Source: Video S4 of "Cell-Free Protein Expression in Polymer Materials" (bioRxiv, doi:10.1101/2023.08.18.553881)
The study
The authors freeze-dry cell-free protein synthesis reactions (E. coli lysate, T7 RNA polymerase, energy sources, building blocks and DNA; no living cells), embed the powder in plastics using solvent or heat, then add water and test for DNA-encoded functions.

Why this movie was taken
It is the two-DNA film in a set that also includes no-DNA, sfGFP-only and mRuby-only films. Two "inks" of crushed powder in PLGA dissolved in acetone were cast on a glass-bottom slide: a drop with sfGFP plasmid was dried, then a drop with mRuby plasmid was placed in contact with it and dried. The movie's documentation does not separately state which lobe is which. The film was covered with water and kept at 37°C. Merged channels: DIC (grey, film morphology), sfGFP (green; label "suGFP"), mRuby (red; label "AF568"). Widefield, 10x objective, stitched tiles covering the whole film. One frame per hour; printed clock about 9 min to 24 h 9 min. Scale bar 1000 µm.

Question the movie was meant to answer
Does fluorescence in either channel change after water is added, and if so, when and where in the joined film?

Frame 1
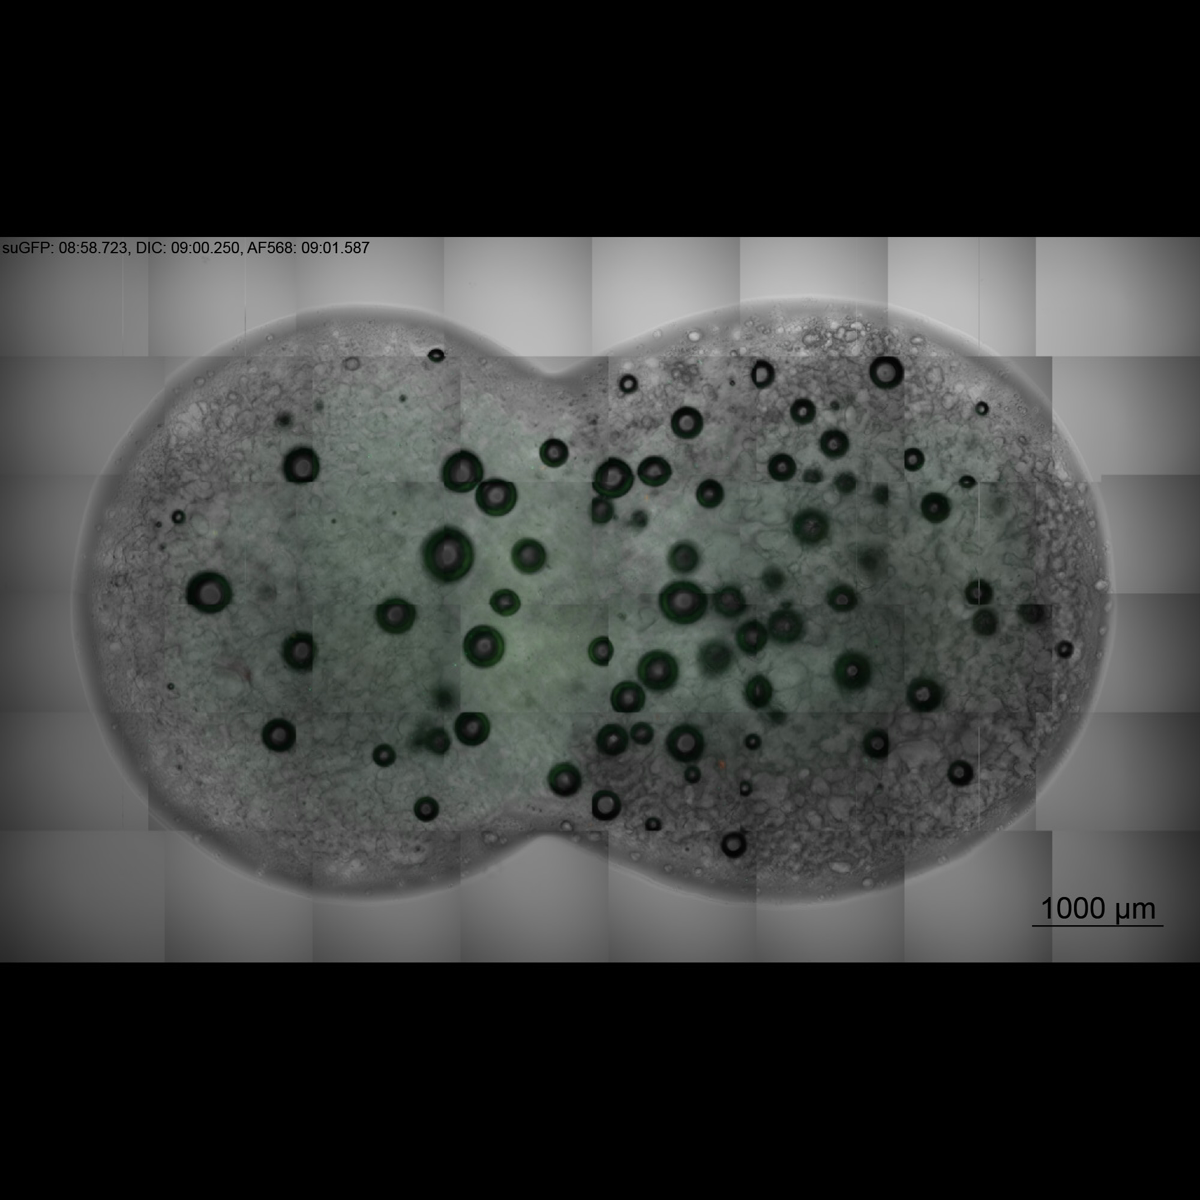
This is a gene-expression system without cells: E. coli lysate, T7 RNA polymerase, nucleotides, amino acids, energy substrates and plasmid, held dry in a porous PLGA film. Drying stops the chemistry. Water should seep in, dissolve the powder and let the polymerase transcribe the plasmids while lysate ribosomes translate the mRNA. Each reporter must then fold and form its chromophore using oxygen, so fluorescence lags behind protein synthesis. With sfGFP and mRuby plasmids cast in separate, touching drops, the film tests whether each DNA program runs where it was placed, or whether plasmid, mRNA or protein spreads across the join.

At about 9 minutes on the clock, the film is wet, and its two lobes are fused at a broad waist. The right lobe has coarser, vesicle-like pores and more dark-rimmed spheres, probably gas bubbles trapped during casting or wetting. Weak sfGFP-channel signal already spans the interior of both lobes, strongest near the junction and faint at the margins. It could be early sfGFP, but lysate or polymer autofluorescence, greater film thickness and widefield blur could also produce it; one frame cannot separate these. mRuby shows no clear regional signal, so neither lobe can yet be assigned to a plasmid.

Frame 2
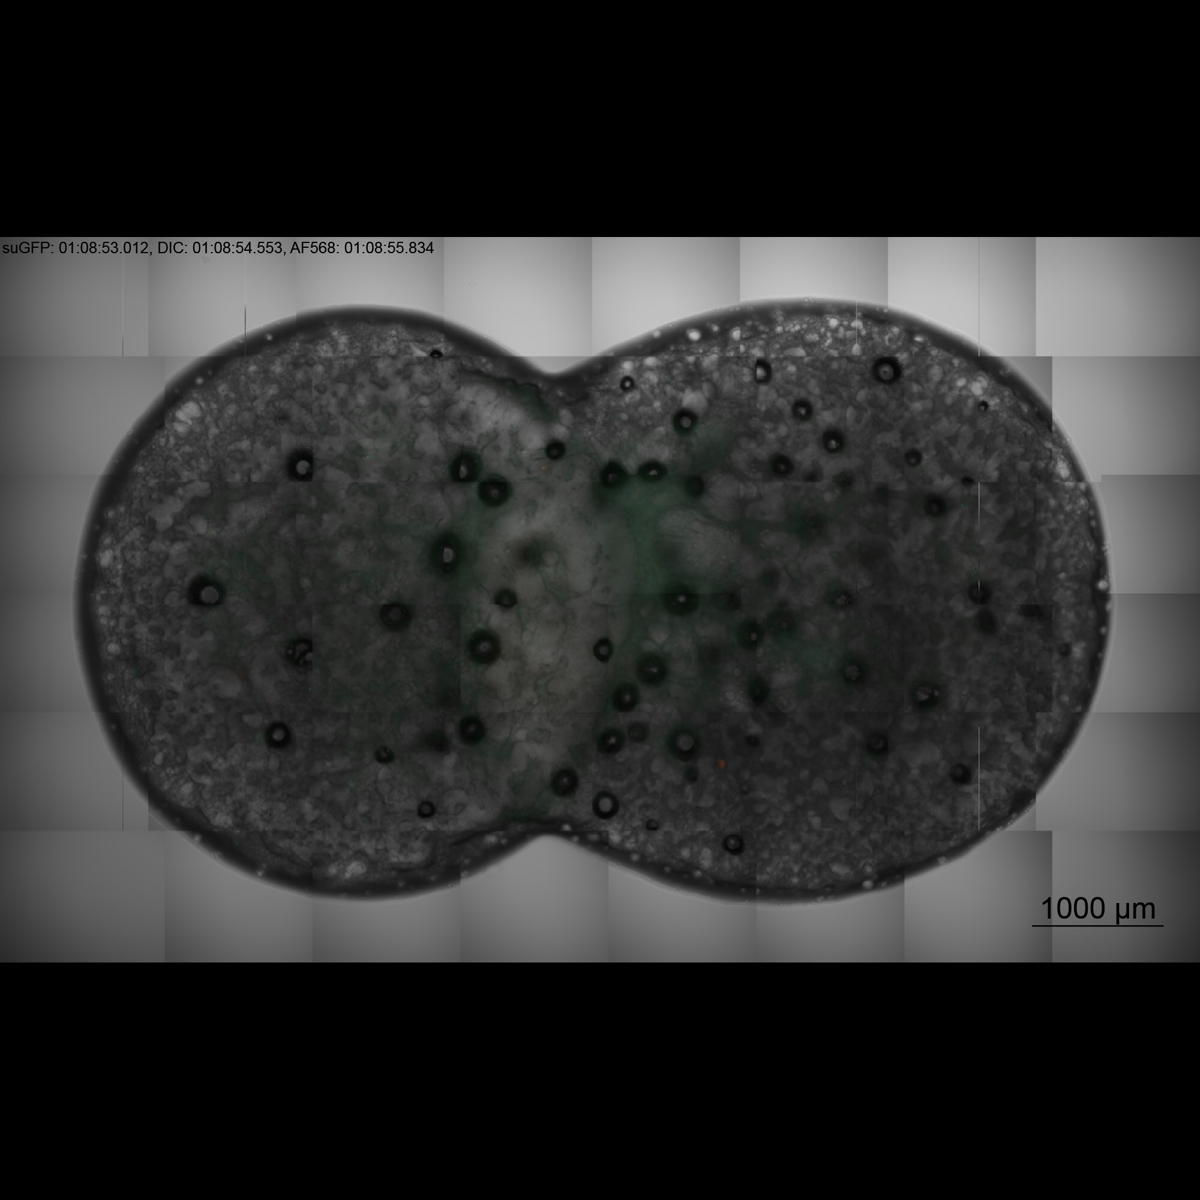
Water is restructuring the polymer faster than the reaction is producing detectable reporter. Over this first hour the PLGA turns darker and mottled in DIC while its outline holds, as expected if water enters the matrix, plasticises it at 37°C and opens pores that scatter light. Most of the dark-rimmed spheres shrink in place, supporting trapped gas that is dissolving or being displaced. The waist becomes a smoother, clearer zone with a wrinkled upper edge, perhaps a water-filled blister or softened seam where the second drop's acetone redissolved the first.

The broad sfGFP-channel haze fades, while a patch just right of the waist strengthens. The companion no-DNA film starts with the same haze and loses it over the same hour, so the haze is background rather than early sfGFP. Autofluorescent lysate leaching out, masking by the cloudier film, or flavins being reduced as metabolism restarts could each explain the loss. The patch could be pooled lysate or new sfGFP. mRuby shows no regional rise, so the lobes remain unassigned.

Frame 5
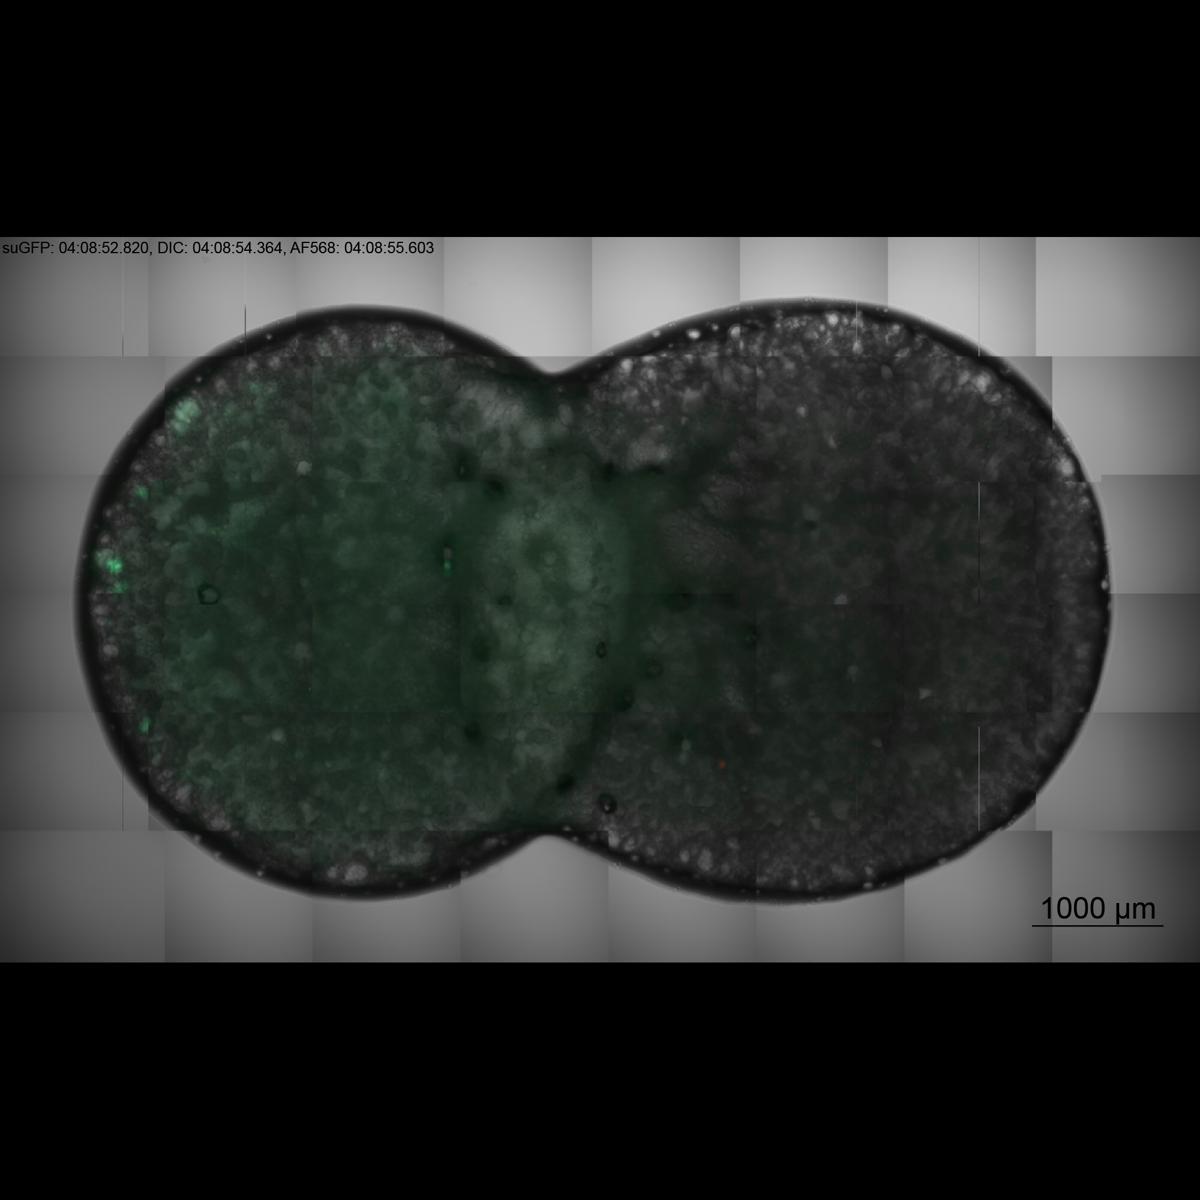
The left lobe is now making sfGFP, which probably identifies it as the sfGFP-plasmid drop. Signal appears by about 2 h as small foci at its outer margin and a faint haze inside, then strengthens each hour across the lobe. The marginal foci are probably powder-rich pores where water and oxygen arrive early. Both lobes keep wetting, and most trapped bubbles shrink away, yet only one brightens strongly, so autofluorescence or film clearing alone fits poorly. The companion sfGFP-only film also switches on at about 2 h, whereas the no-DNA film stays nearly flat to 4 h.

sfGFP also fills the waist and fades beyond an arc that continues the left lobe's circular outline. The arc probably marks the original edge of that drop, suggesting that plasmid and product mostly remain where they were cast, though some diffusion is possible. The earlier patch right of the waist hardly changes while the lobe rises several-fold, favouring pooled lysate over early sfGFP.

The right lobe shows no clear mRuby rise; one unchanged speck is not expression. Slower chromophore maturation, weaker synthesis or scattering could delay detection.

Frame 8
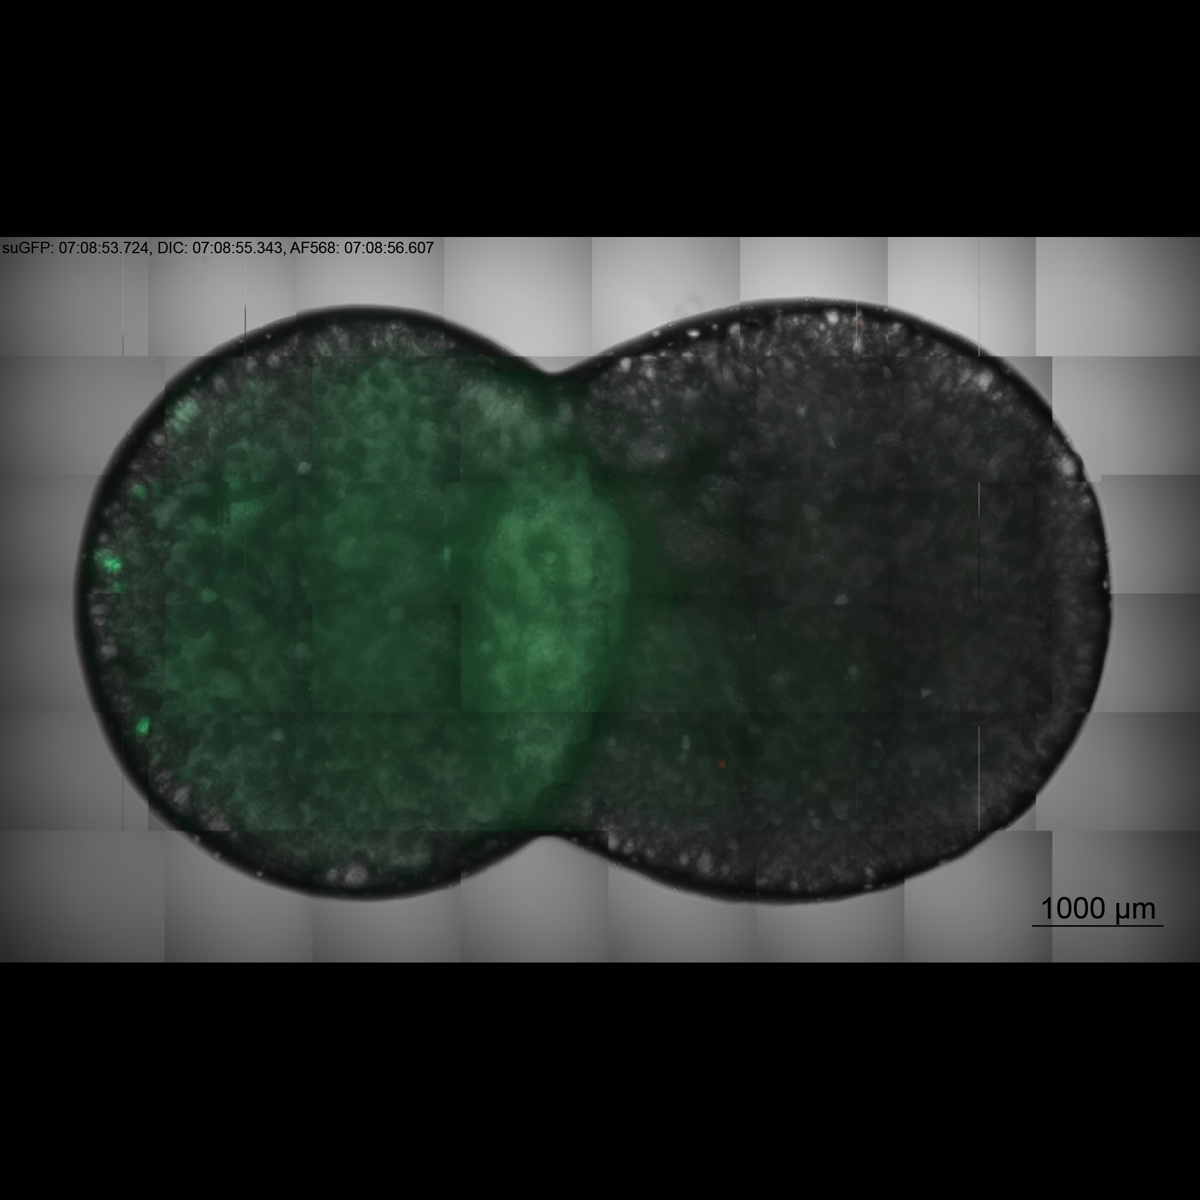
The sfGFP reaction is still accumulating product at 4 to 7 h, so energy, amino acids and oxygen have not run out. The sfGFP signal climbs at every hourly step across the left lobe and most steeply in the waist, now the brightest region. The waist exceeds the neighbouring left lobe by about 1.4-fold, much as the background haze did at 9 minutes, so a thicker or clearer layer is probably enough to explain it; extra lysate and energy from an overlapping second drop is possible but not needed. The marginal foci diverge: the earliest stop gaining by about 5 h, as if spent or leaking, while a lower one more than doubles.

The waist's outer arc stays in place, and the graded halo beyond it does not widen relative to the waist. Free sfGFP in water could diffuse about a millimetre in three hours, so the PLGA pores probably confine it or its plasmid. The last trapped bubbles vanish while the arc holds, so continued wetting has not mixed the lobes. The right lobe still shows no regional mRuby rise, only a barely detectable focus at its upper rim by 7 h, so its reaction is slower, weaker or failing.

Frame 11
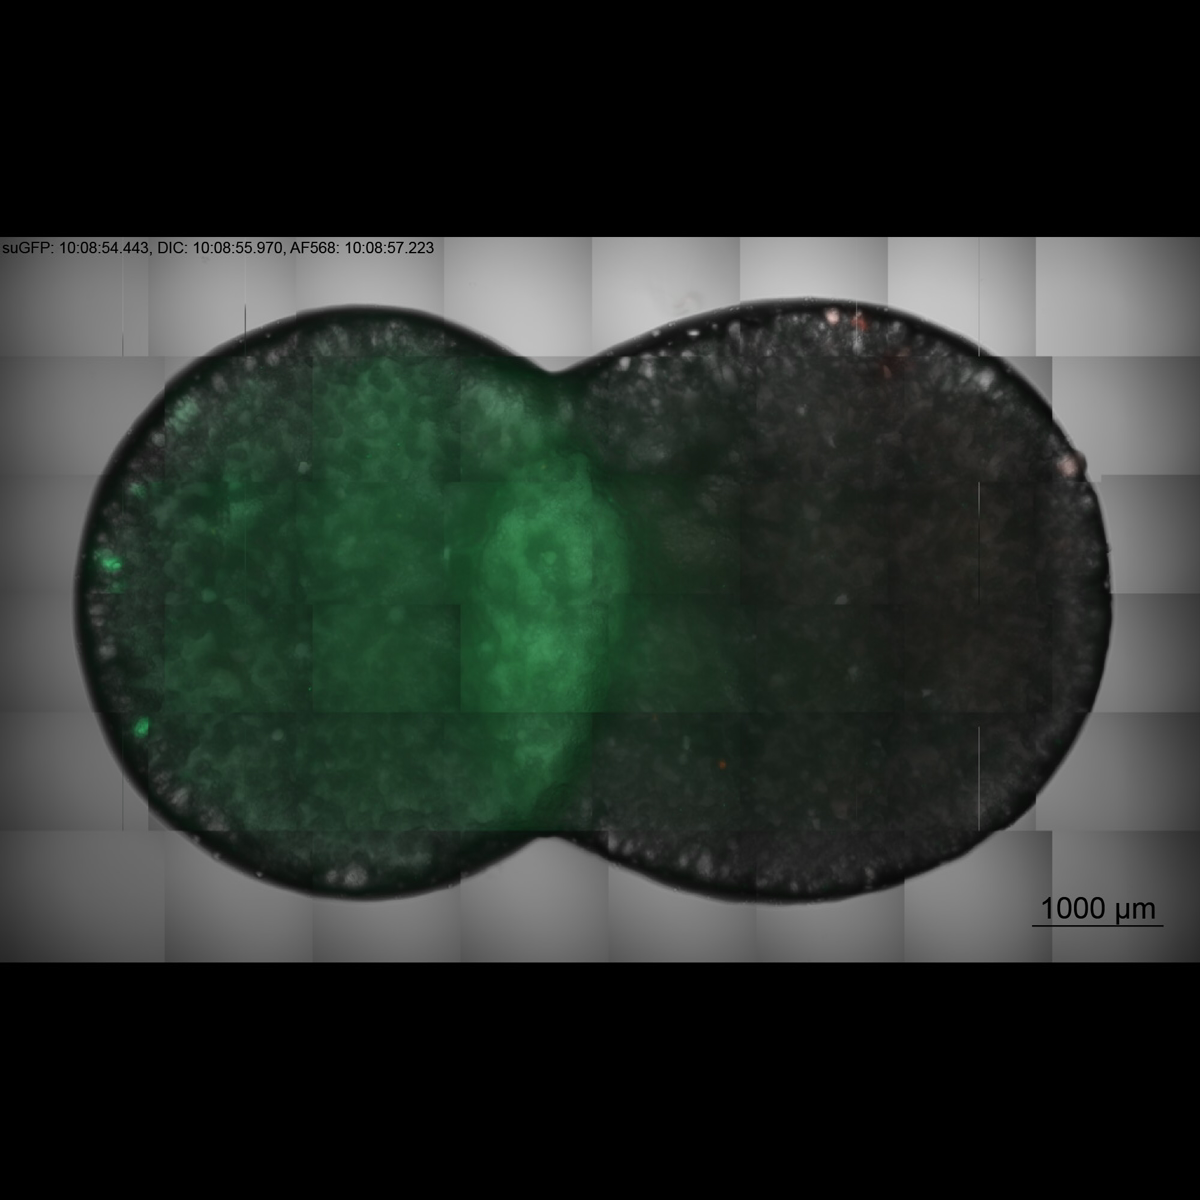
The right lobe is now making mRuby, which probably identifies it as the mRuby-plasmid drop. mRuby brightens in foci along its upper outer margin from about 7 to 8 h, and by 10 h another focus appears at its outer right margin and a faint haze spreads through its outer interior. The left lobe shows neither, so general autofluorescence is a poorer explanation. Like sfGFP, mRuby appears first at the rim, probably because rim pores receive oxygen and water most easily. In the companion mRuby-only film the signal also waits until about 9 h, so the delay belongs to this ink rather than to its neighbour. Purified mRuby matures with a half-time of 2.8 h at 37°C [PMC2633614]; maturation alone therefore seems too short to account for the wait, and scarce oxygen or slow synthesis probably adds to it.

sfGFP keeps accumulating in the left lobe and waist, but gains little in the last hour, perhaps as resources begin to run down. Its arc stays fixed, so the two programs remain mostly separate, though strong sfGFP could mask weak mRuby in the waist.

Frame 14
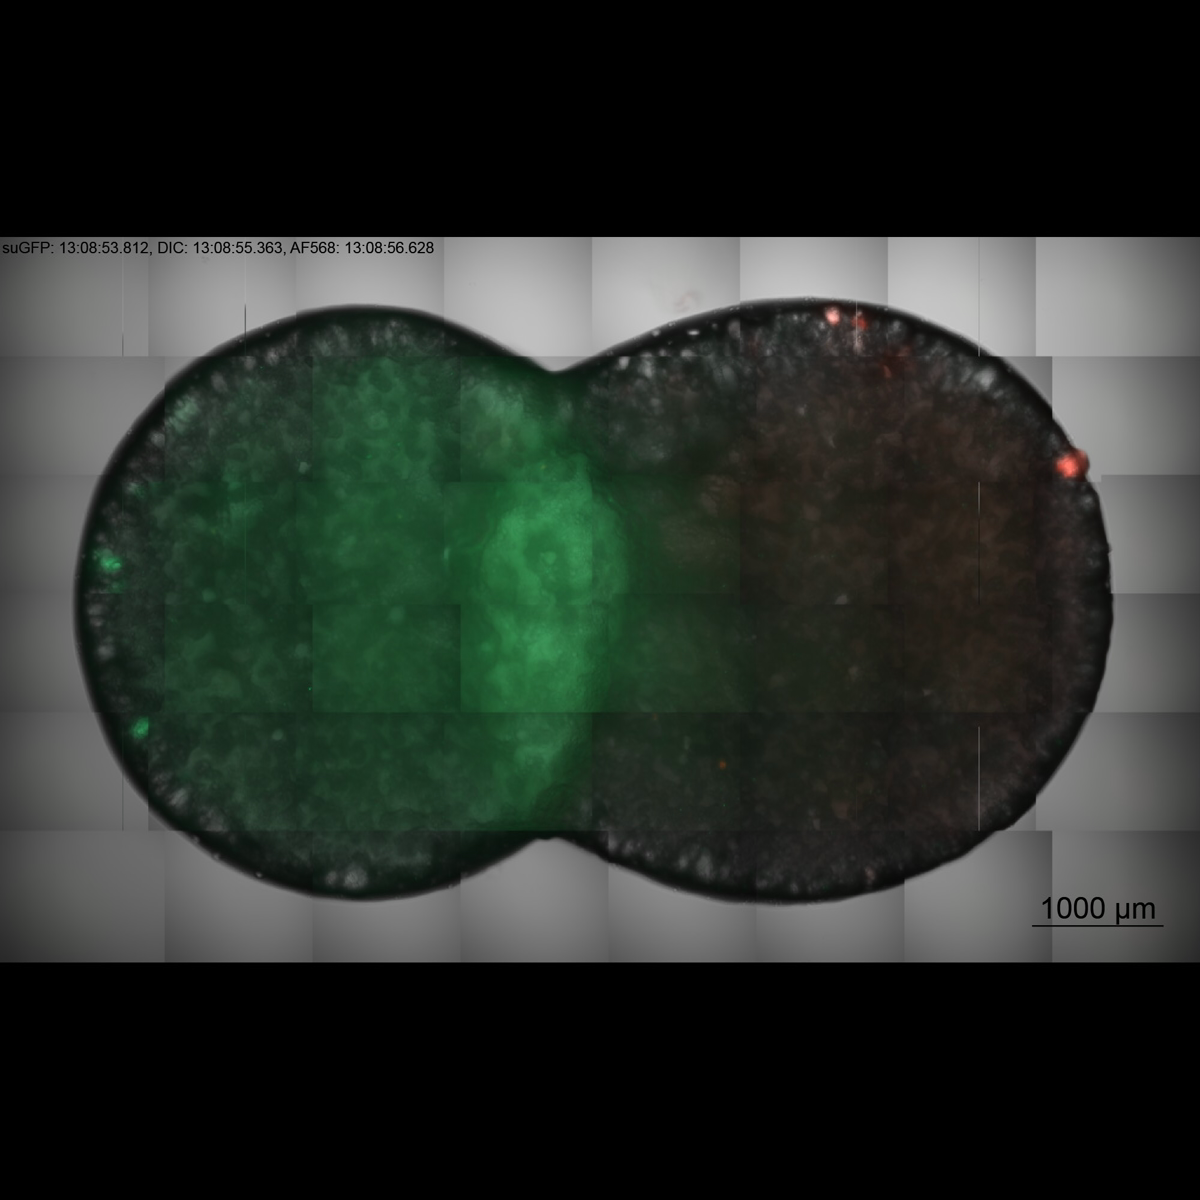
The mRuby reaction moves from scattered rim foci to lobe-wide accumulation, while the sfGFP reaction slows. The focus at the right lobe's outer margin brightens steeply after 11 h, and mRuby haze spreads through the upper and outer interior by 13 h, though the lower part lags. This strengthens the assignment of the right lobe to the mRuby plasmid. The rim-to-interior order fits oxygen-limited chromophore maturation: as lysate metabolism slows, oxygen may reach deeper pores and mature mRuby made earlier. Continued synthesis could give the same rise.

sfGFP gains only about a tenth in the left lobe and somewhat more in the waist over three hours, and its early marginal foci dim. Some of that gain may not be sfGFP: the companion no-DNA film brightens in this channel between about 8 and 12 h, perhaps as oxygen returns and re-oxidises lysate flavins. Since sfGFP is stable, the slowing suggests that synthesis has nearly stopped, probably through spent energy or inhibitory by-products, while foci may leak product.

The sfGFP arc holds, but just beyond it a weak mixed sfGFP and mRuby signal emerges. That may be limited diffusion or co-expression across the seam, although widefield blur from the bright waist also contributes.

